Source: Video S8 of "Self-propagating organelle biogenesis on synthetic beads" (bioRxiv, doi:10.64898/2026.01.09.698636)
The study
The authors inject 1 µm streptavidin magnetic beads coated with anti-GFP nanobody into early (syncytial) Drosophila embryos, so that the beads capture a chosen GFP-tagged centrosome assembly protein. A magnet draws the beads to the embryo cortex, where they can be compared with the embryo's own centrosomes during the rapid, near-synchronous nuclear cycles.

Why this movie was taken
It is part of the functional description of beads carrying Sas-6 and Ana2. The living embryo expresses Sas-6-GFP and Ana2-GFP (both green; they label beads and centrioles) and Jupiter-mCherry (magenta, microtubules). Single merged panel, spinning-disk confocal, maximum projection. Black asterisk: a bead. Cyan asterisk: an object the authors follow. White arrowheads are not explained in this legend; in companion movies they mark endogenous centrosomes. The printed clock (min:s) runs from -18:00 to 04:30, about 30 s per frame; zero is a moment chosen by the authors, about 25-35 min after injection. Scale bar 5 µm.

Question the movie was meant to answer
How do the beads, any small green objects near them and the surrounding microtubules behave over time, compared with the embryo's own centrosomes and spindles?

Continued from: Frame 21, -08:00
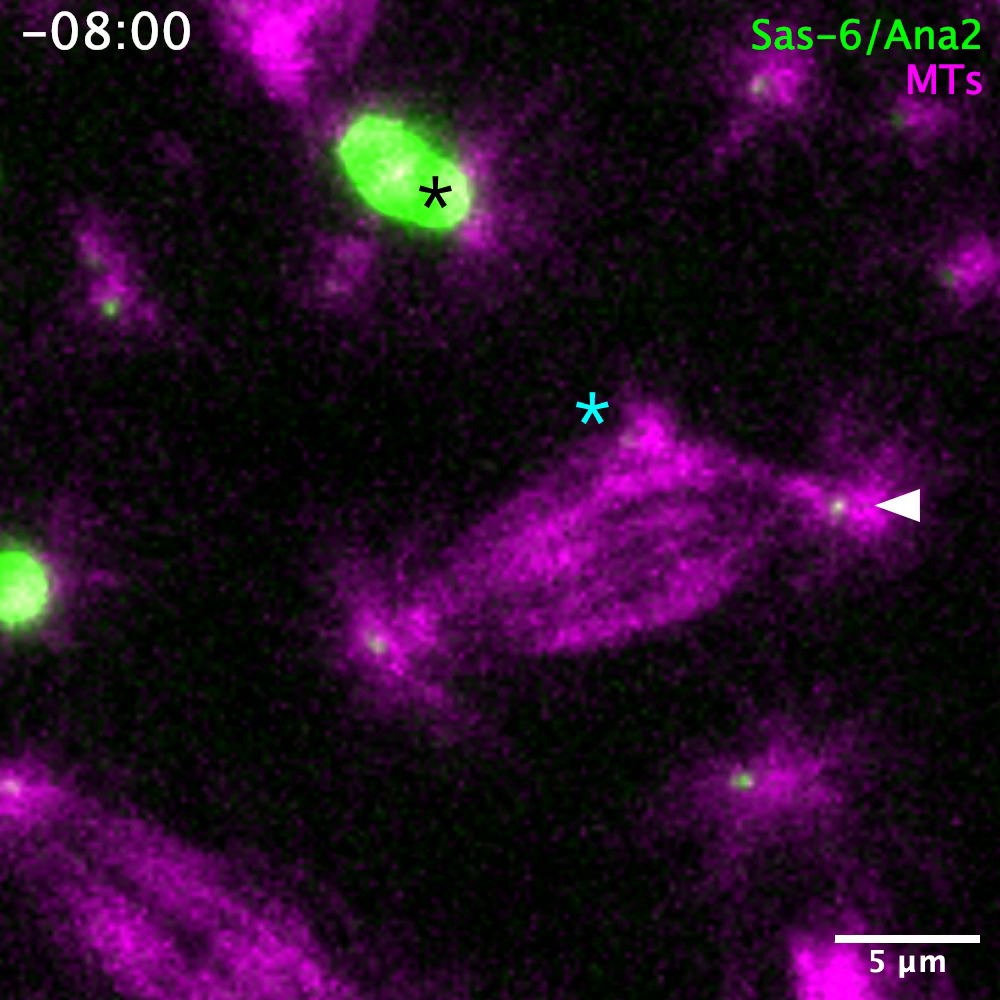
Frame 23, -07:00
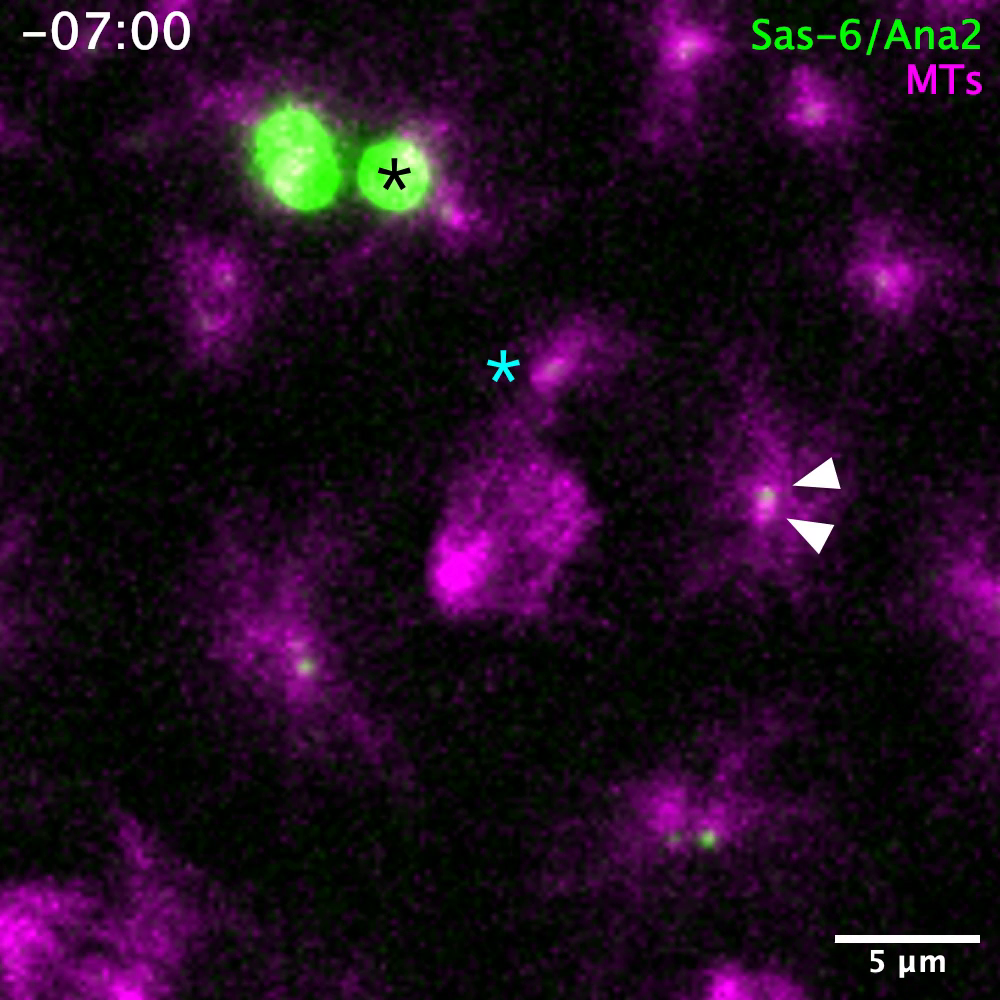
The nuclei pass through telophase, and the extra pole behaves like a spindle pole rather than a merged one. Within 30 s the tripolar spindle's Jupiter-labelled microtubules collapse into a compact midzone remnant, as at the last exit, but this one is lopsided: one dense lobe faces the opposite centrosome, and a broader part at first forks, one branch toward the cyan-asterisked pole. That suggests the third pole had its own share of spindle, although its chromosomes remain unseen.

The endogenous poles peak near 17.8 µm apart, then slacken to about 17 µm. The extra pole moves outward, from 4.2 to about 6.7 µm off their axis; its thin bundle to the arrowheaded centrosome disappears, leaving only a faint strand to the midzone.

Both endogenous centrosomes of this spindle, and one neighbour's, now begin resolving into two Sas-6/Ana2 foci; the extra pole shows no clear pair. The bead aggregate separates. At the rim of the asterisked bead, where the one-sided fringe spread at -08:00, a faint Sas-6/Ana2 focus appears at -07:30 and by -07:00 heads a compact microtubule cluster still touching the bead, so another body is probably forming on its surface.

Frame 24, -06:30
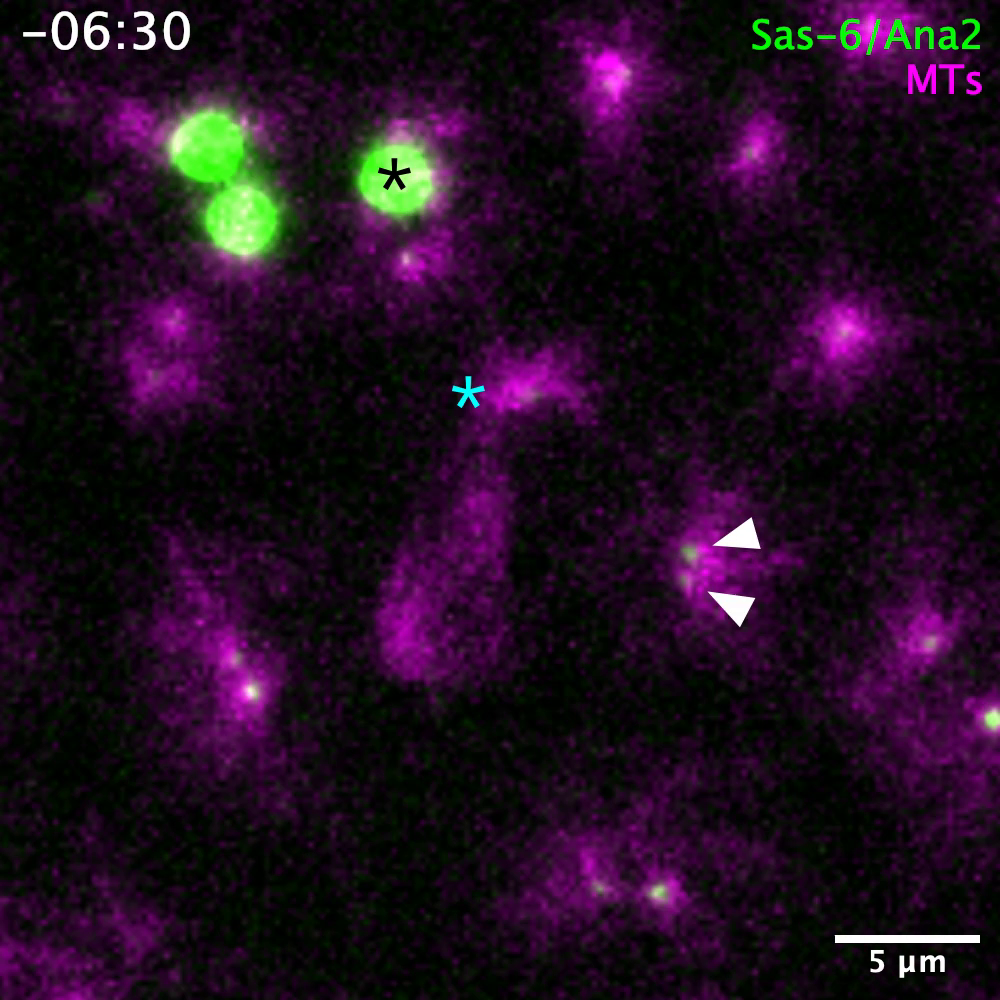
The nuclei are finishing telophase as their centrosomes separate into pairs, and a bead-derived body now does the same. The body that left the beads at -13:00, drifting since with one Sas-6/Ana2 focus and its own microtubules, resolves into two foci about 0.6 µm apart. It does so in step with the endogenous centrosomes, although it never joined a spindle: the opposite pair opens from about 0.8 to 1.2 µm, the arrowheaded pair to about 1 µm and a neighbour's from about 1.2 to 2 µm. The extra pole spreads its microtubules but keeps one weak focus, so it has not visibly joined this step; a closely spaced or dim pair could be missed.

The central-spindle remnant loses its dense Jupiter-labelled lobe, as overlapping microtubules disassemble. What remains is flask-shaped, its neck pointing toward the extra pole, further evidence that this pole shaped the spindle. The endogenous poles slacken to about 16 µm apart.

The three beads are now distinct; the asterisked one carries patchy Jupiter signal rather than an even aster. The small focus leaves a visible gap from this bead. Shared flow may have carried it, but it first appeared at the bead rim, so release is likely.

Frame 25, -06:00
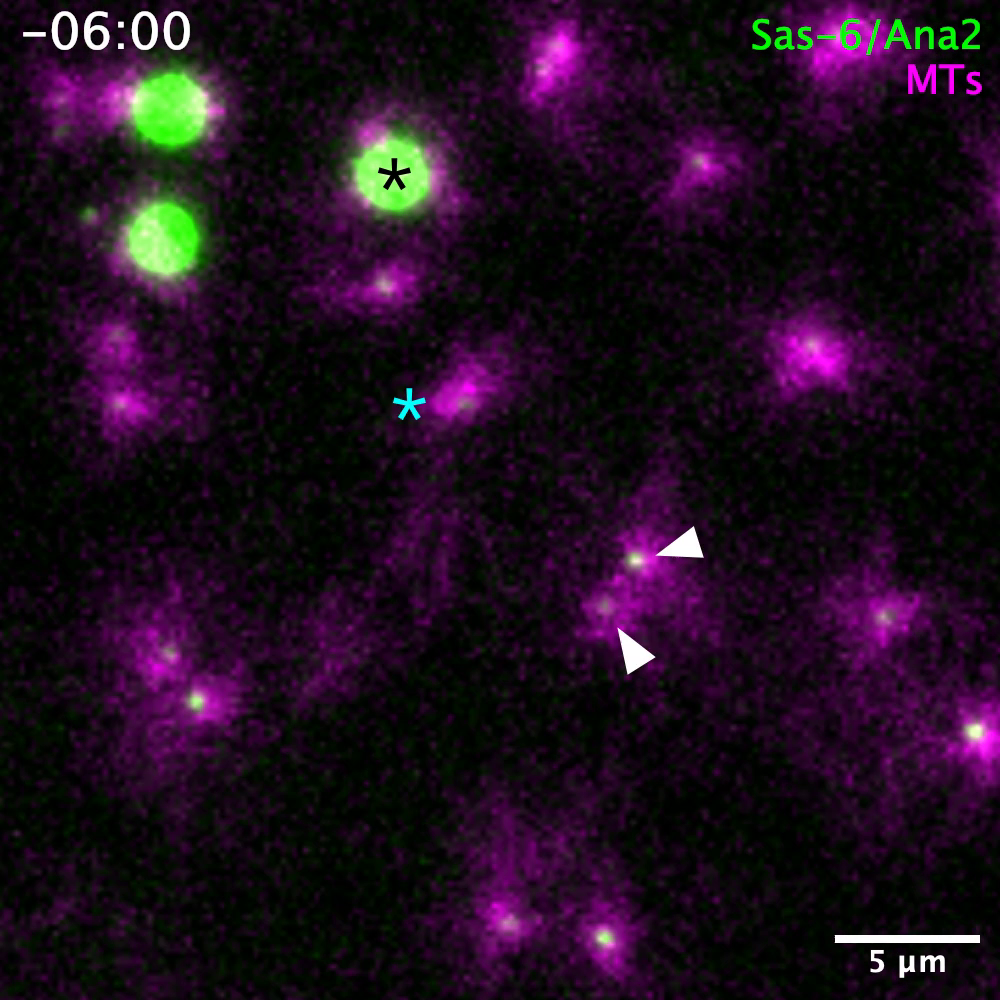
The embryo is completing mitotic exit: its centrosome pairs keep separating while the last spindle disassembles. The arrowheaded foci open from about 1 to 1.9 µm, the opposite pair from about 1.2 to 1.9 µm and the lower neighbour's from about 2 to 3.4 µm. In each pair the dimmer Sas-6/Ana2 focus now has its own microtubules, as if both centrioles are competent to nucleate. The bead-released body's pair opens too, from about 0.6 to 1 µm inside a shared microtubule cluster. The flask-shaped midzone falls to faint strands, probably as its overlapping microtubules depolymerise.

The extra pole draws its microtubules into a tighter cluster around one weak focus. It drifts about 2 µm, as the endogenous pairs do, and stays roughly 8 µm from the arrowheaded pair, so shared flow explains its movement. Its failure to form a visible pair now contrasts with the brighter released body, though dimness still limits this.

In this view, which appears centred on the asterisked bead, its candidate body goes from about 2.8 to 3.9 µm from the bead's centre, confirming separation. The other two beads part, with Jupiter signal on them but no asters; a faint focus beside one has little microtubule signal.

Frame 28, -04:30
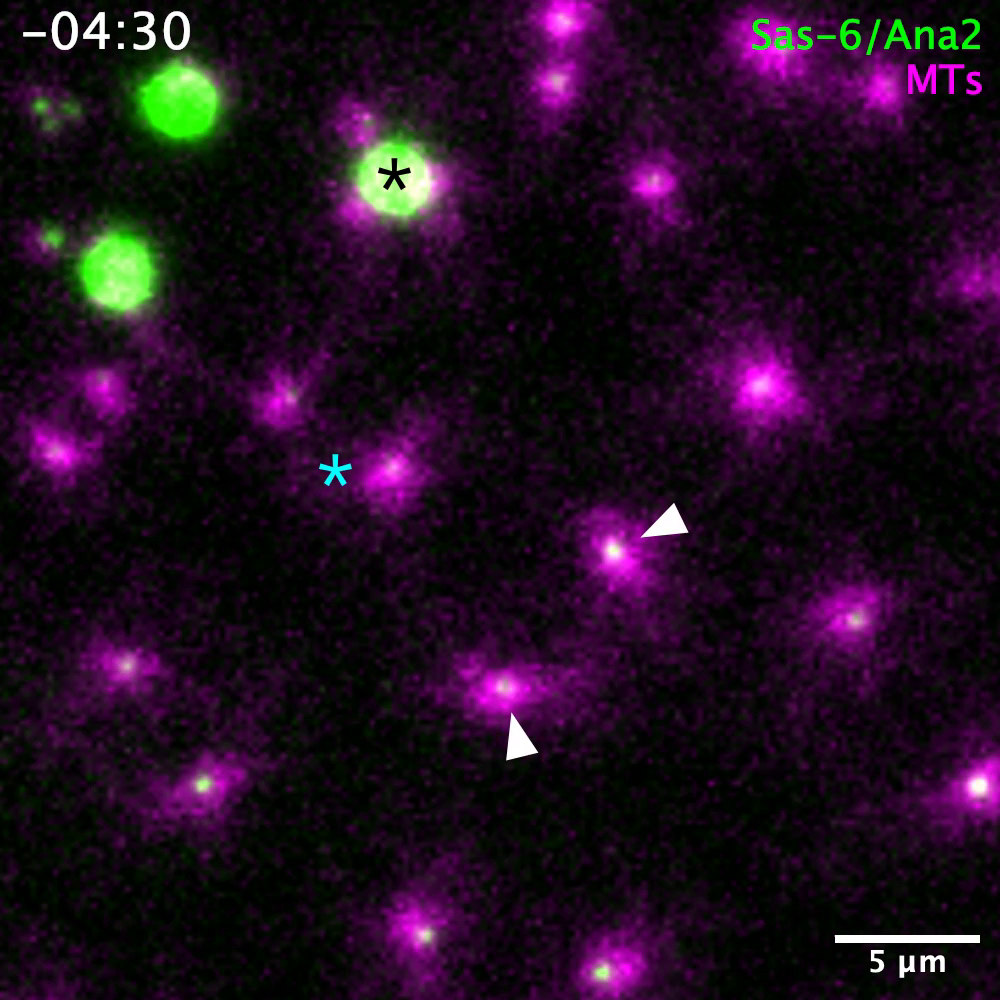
The embryo is entering interphase, and its centrosomes repeat their separation on schedule. The arrowheaded pair opens from about 1.9 to 4 µm in the first 30 s, then more slowly to 6 µm, closely matching its previous course 9.5 min earlier. That interval fits a syncytial cycle of about this length. The opposite pair reaches about 4.9 µm, and the last midzone strands disappear. The bead-released body completes the same step more slowly: its foci part from about 1 to 2 µm, each with its own microtubule cluster, so it has behaved like a duplicated centrosome.

The extra pole stays single, its Sas-6/Ana2 signal now nearer half of a centrosome's. It lies about 8 µm from both arrowheaded centrosomes, so it could again become a third corner of their nucleus. The other released candidate, still single, now lies about 8.3 µm from the asterisked bead.

That bead gathers a compact halo of Jupiter signal on all sides, strongest near -05:00 but uneven and without long rays. Part of it bulges outward with a faint focus, probably another body leaving the surface. By contrast, the clearer foci beside the other beads have few microtubules, so Sas-6/Ana2 signal alone does not predict nucleation.

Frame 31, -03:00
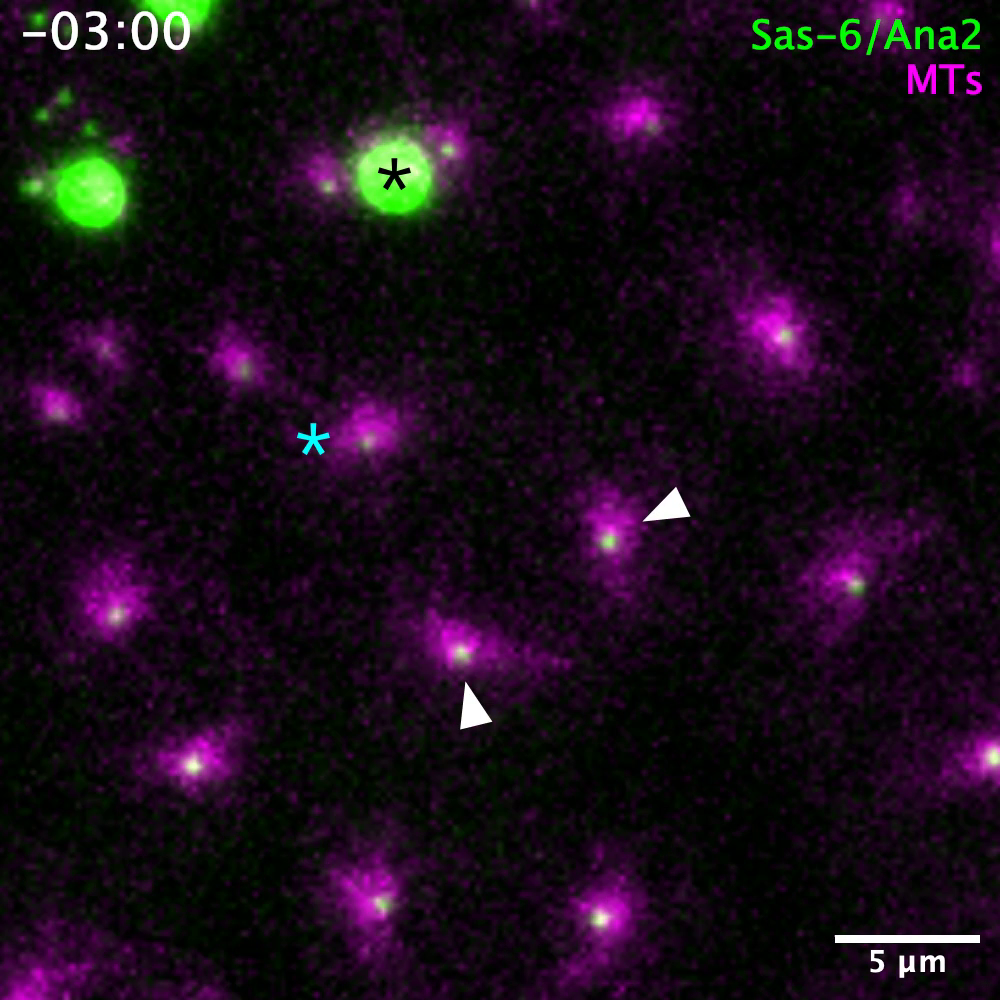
The embryo remains in interphase, and the bead surface is resolving into discrete centrosome-like bodies. The Jupiter-labelled bulge seen at -04:30 does leave: it moves from about 2.3 to 5.2 µm from the asterisked bead's centre by -03:30. In the first 30 s it outpaces nearby clusters, so shared flow alone does not explain its departure.

The bead's remaining patches consolidate into two compact microtubule clusters on opposite sides, each with a distinct Sas-6/Ana2 focus about 2 µm from the bead's centre. They shift with the surrounding flow but stay beside the bead, favouring attachment over chance passage. Nucleation thus probably belongs to small bodies at the surface rather than the whole coat. Foci beside the other visible bead remain mostly poor in microtubules.

The arrowheaded centrosomes plateau at 6-6.6 µm apart. The extra pole, still single, lies about 8 and 9 µm from them, keeping its third-corner position.

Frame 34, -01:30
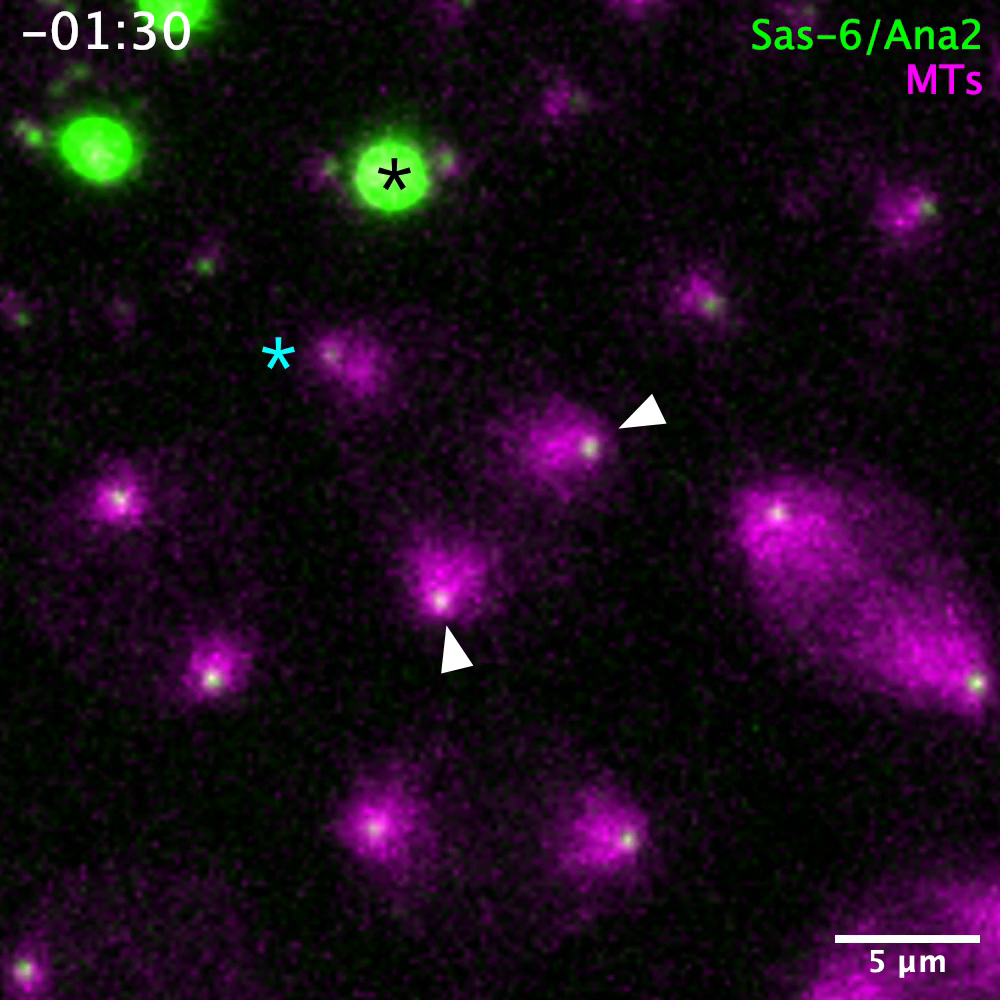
The nuclei are re-entering mitosis, and a local timing gradient now shows. The neighbour on the arrowheaded nucleus's far side from the beads leads: its centrosomes thicken by -02:00, and by -01:30 Jupiter-labelled microtubules fill the space between them, so its envelope has probably become permeable. The arrowheaded pair trails by about 30 s. Its asters shrink until -02:00, then thicken sharply toward the nucleus, matching -11:00 about 9.5 min earlier. This lag fits a spreading wave of Cdk1 activation, as known in syncytial embryos.

The arrowheaded centrosomes separate from about 6.4 to 7.4 µm. The extra pole, about 9.4 µm from each, also gathers microtubules on its nuclear side, though more weakly. It is responding in step but has not joined an array.

The two bodies beside the asterisked bead lose much of their microtubule signal but stay about 2 µm from its centre while surrounding centrosomes drift about 3 µm, strengthening the case for attachment.

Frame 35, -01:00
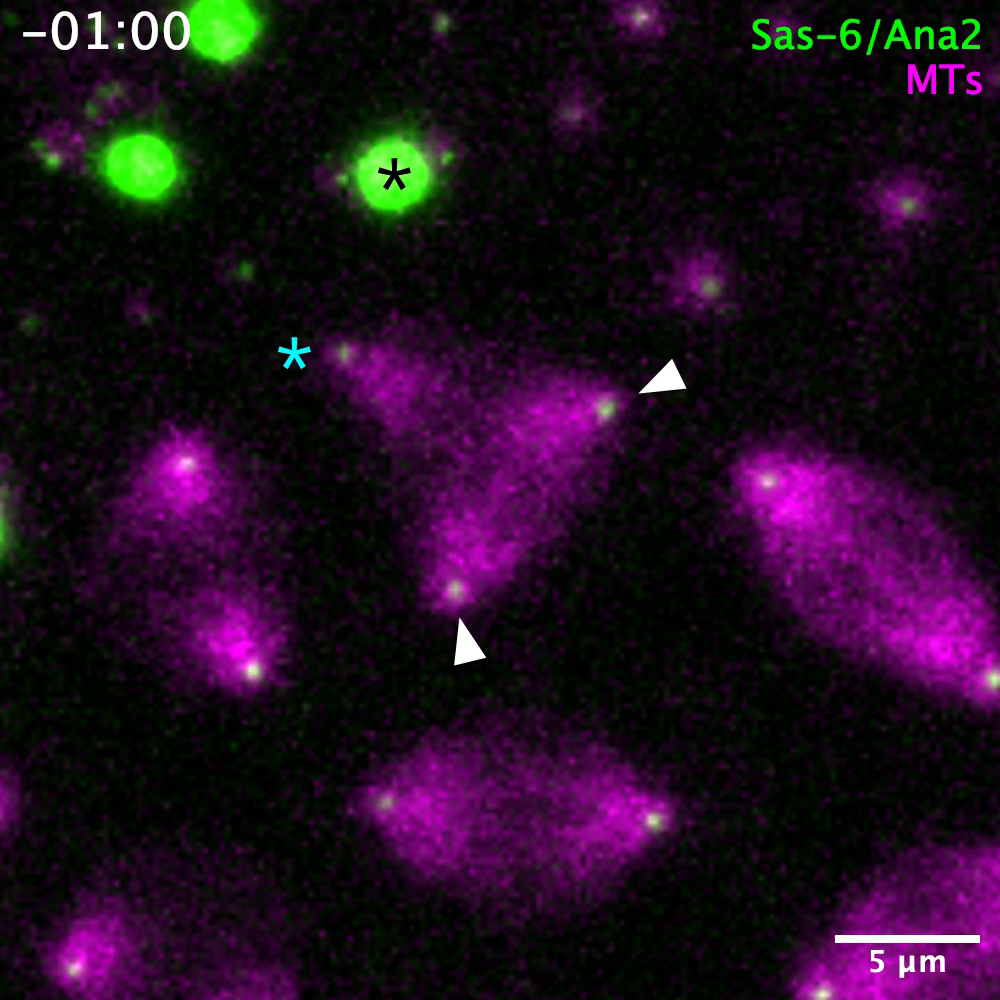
The arrowheaded nucleus has probably just become permeable, and for the second cycle running the extra body is captured as a third spindle pole. Jupiter-labelled microtubules that faced the nucleus now bridge its two endogenous centrosomes, which separate from about 7.4 to 8.1 µm. The cyan-asterisked body's cluster opens into a cone that joins this array more faintly, about 9 µm from each of them, with a single Sas-6/Ana2 focus at its tip. This repeats the step at -10:30, 9.5 min earlier, so its position beside the nucleus seems enough to recruit it again. Its focus has changed meanwhile: it held about a third of an endogenous pole's Sas-6/Ana2 then and holds about two-thirds now, so the body has probably been accumulating these proteins. Free clusters away from nuclei stay small and round, which supports a chromatin effect.

The nucleus on the opposite side from the leading neighbour still has two separate, thickening asters, while the leader elongates from about 9.0 to 10.4 µm, so the timing gradient continues.

The two foci at the asterisked bead remain within about 2 µm of its centre with little microtubule signal, and no bead-centred aster forms.

